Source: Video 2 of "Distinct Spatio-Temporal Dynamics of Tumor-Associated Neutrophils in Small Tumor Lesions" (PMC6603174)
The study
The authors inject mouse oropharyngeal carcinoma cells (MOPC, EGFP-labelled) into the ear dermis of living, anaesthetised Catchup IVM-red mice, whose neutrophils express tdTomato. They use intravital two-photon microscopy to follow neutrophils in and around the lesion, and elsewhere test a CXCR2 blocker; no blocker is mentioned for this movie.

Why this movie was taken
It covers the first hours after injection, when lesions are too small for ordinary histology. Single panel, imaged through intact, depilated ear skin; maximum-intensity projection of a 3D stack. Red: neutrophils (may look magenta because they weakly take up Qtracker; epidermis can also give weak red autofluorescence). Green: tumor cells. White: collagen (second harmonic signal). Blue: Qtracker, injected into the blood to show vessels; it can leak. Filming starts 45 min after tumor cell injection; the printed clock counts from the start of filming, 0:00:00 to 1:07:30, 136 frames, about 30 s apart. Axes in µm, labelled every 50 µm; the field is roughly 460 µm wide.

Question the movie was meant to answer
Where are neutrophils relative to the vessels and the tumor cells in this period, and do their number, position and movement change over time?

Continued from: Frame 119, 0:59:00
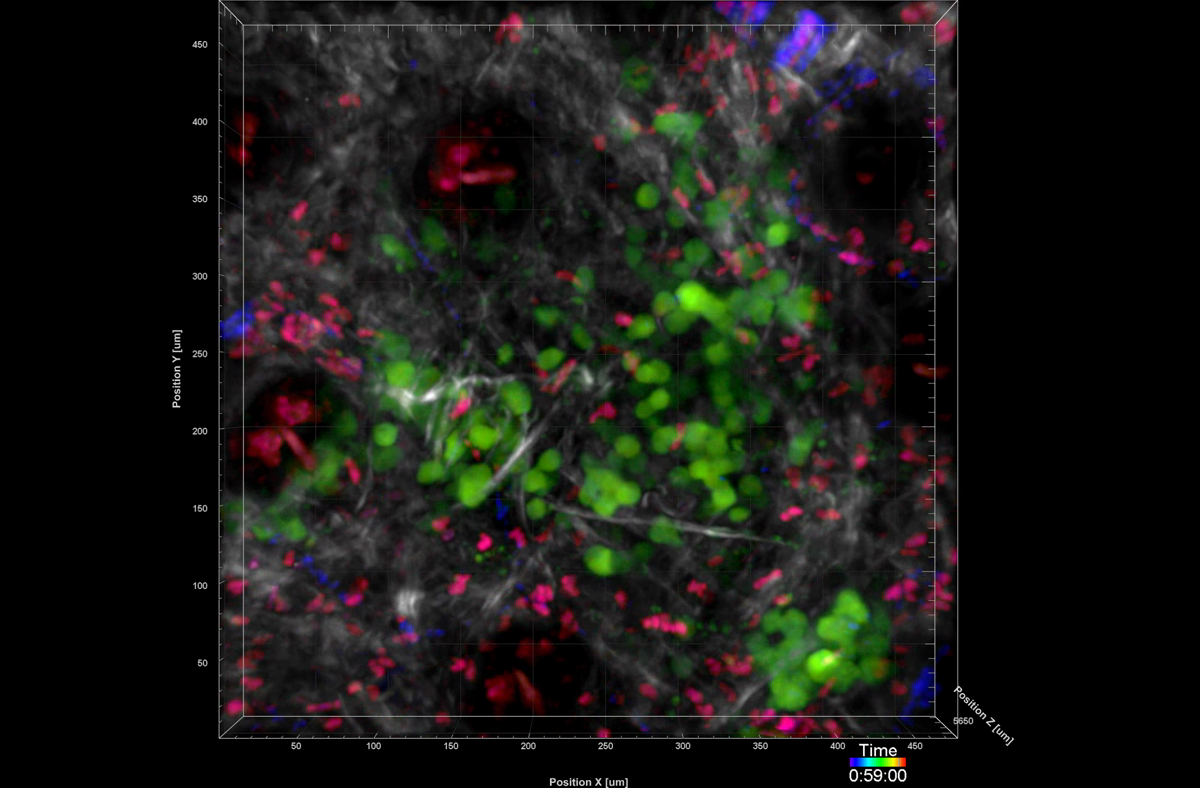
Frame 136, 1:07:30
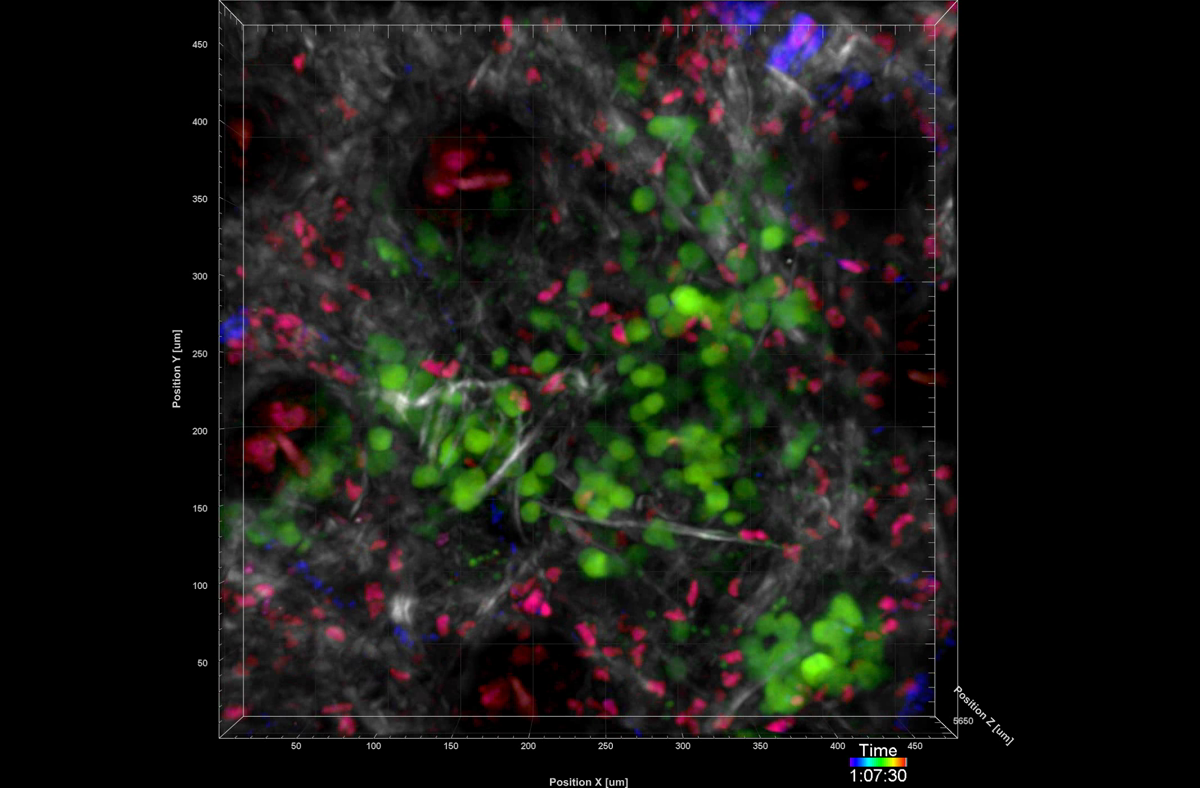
By just under two hours after injection, neutrophils are spread through the dermis on every side of the lesion and repeatedly probe its interior, yet they build no lasting cluster on the carcinoma cells. The clearest inward route follows collagen. A neutrophil leaves the lower margin after 1:03:30, stretches along the thick bundle beside the left lobe at close to 20 µm/min, and lies by a carcinoma cell at its upper end by 1:06:00–1:07:30. The one that entered the left lobe stays about 12 minutes before reaching its upper collagen, so not every visit is brief. Others gather at the wavy collagen joining that lobe to the main mass.

The row across the small cluster refills around 1:00:30–1:02:00 and again at 1:06:00, while the left vessel keeps a looser crowd and its upstream stretch appears empty. The group at the EGFP specks below the left lobe has dispersed, weakening my guess that debris draws neutrophils, but the clump at the branch junction by the lower follicle persists.

Overall, neutrophils along the vessels have stayed at roughly 40–50 while those in tissue have multiplied severalfold. Well-resolved carcinoma cells remain rounded; dim, deeper ones have faded, probably through a shift in imaged depth. Tumor cues and injection injury remain inseparable.

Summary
Freshly injected carcinoma cells, together with the wound made by delivering them, draw neutrophils out of local vessels and into the dermis. At 0:00:00 (45 min after injection), tdTomato neutrophils lie mostly in rows along Qtracker-marked vessels, and the main tumor mass is free of them. By 0:08:30 they crowd the left vessel and the one beside the lower follicle, suggesting adhesion to activated endothelium. From about 0:12:30 they spread off the vessels, and by 0:25:00 they appear in tissue around the lesion while the rows persist, so supply probably continues. One skirts the mass at 0:19:30, and the first clear entry follows at 0:25:00–0:29:00. Afterwards neutrophils patrol as single, changing shapes, form short-lived groups, and sometimes follow collagen. Visits among the tumor cells become more frequent after 0:50:30, some lasting many minutes. Well-resolved carcinoma cells stay rounded and in place. Chemoattractants, integrins and the wall crossing itself are inferred, not seen.

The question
Neutrophils begin mainly along vessels outside the main mass and end dispersed through the dermis, around the lesion and, in projection, among its tumor cells. Countable neutrophils rise from about 60 to about 210. Those along vessels stay at roughly 40–50, while those in tissue climb from about 20 to about 165, so exit is matched by new capture. Movement shifts from vessel-bound rows to wandering, at about 11–19 µm/min for cells that could be followed, with inward and outward paths.

The movie answers this partly. The change in number and distribution is clear, but the exact fold is not: collagen and follicle signals also brighten more than twofold, so imaged depth probably drifts, although bright neutrophils keep their brightness. True contact and wall crossing are not resolved, because depth is projected. Fading Qtracker makes later vessel positions less certain. A single lesion without a sham injection cannot show that tumor cells, rather than wounding, cause recruitment.

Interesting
1. Vessel segments hold and release neutrophils unequally. Strings of cells clear the branch toward the mass within 30 seconds at first, yet line it from 0:21:30. The left vessel is fullest at about 0:33:00–0:43:00 and then loosens, as the lower-follicle row does after about 0:50:00. The junction beside that row keeps a clump for most of the hour. Extravasation hotspots are known in inflamed venules [PMC6456621], but trapping is also possible. Label endothelium and basement membrane, measure flow, and track crossings in 3D.

2. Leaked tracer and neutrophil entry separate in time. Diffuse Qtracker halves over the mass within 3 minutes and in the lower-left dermis within about 18, and is mostly gone by 0:36:00, while tissue neutrophils keep increasing. In the study's CXCR2-blocked movie it also fades, although neutrophils stay mainly in rows along vessels. Fading therefore need not depend on neutrophil exit; drainage, uptake or bleaching could explain it. Inject a second tracer late, with sham-injected ears as controls.

3. Neutrophils move along collagen but build no lasting swarm on tumor cells. Groups in the dermis, including one at EGFP specks, disperse within minutes; only the vessel junction keeps a clump, which may be intravascular. Guidance is moderately supported, since neutrophils also simply follow gaps of least resistance [PMC9038224]. Compare track angles with fibre angles, and add focal laser damage to test swarming capacity.

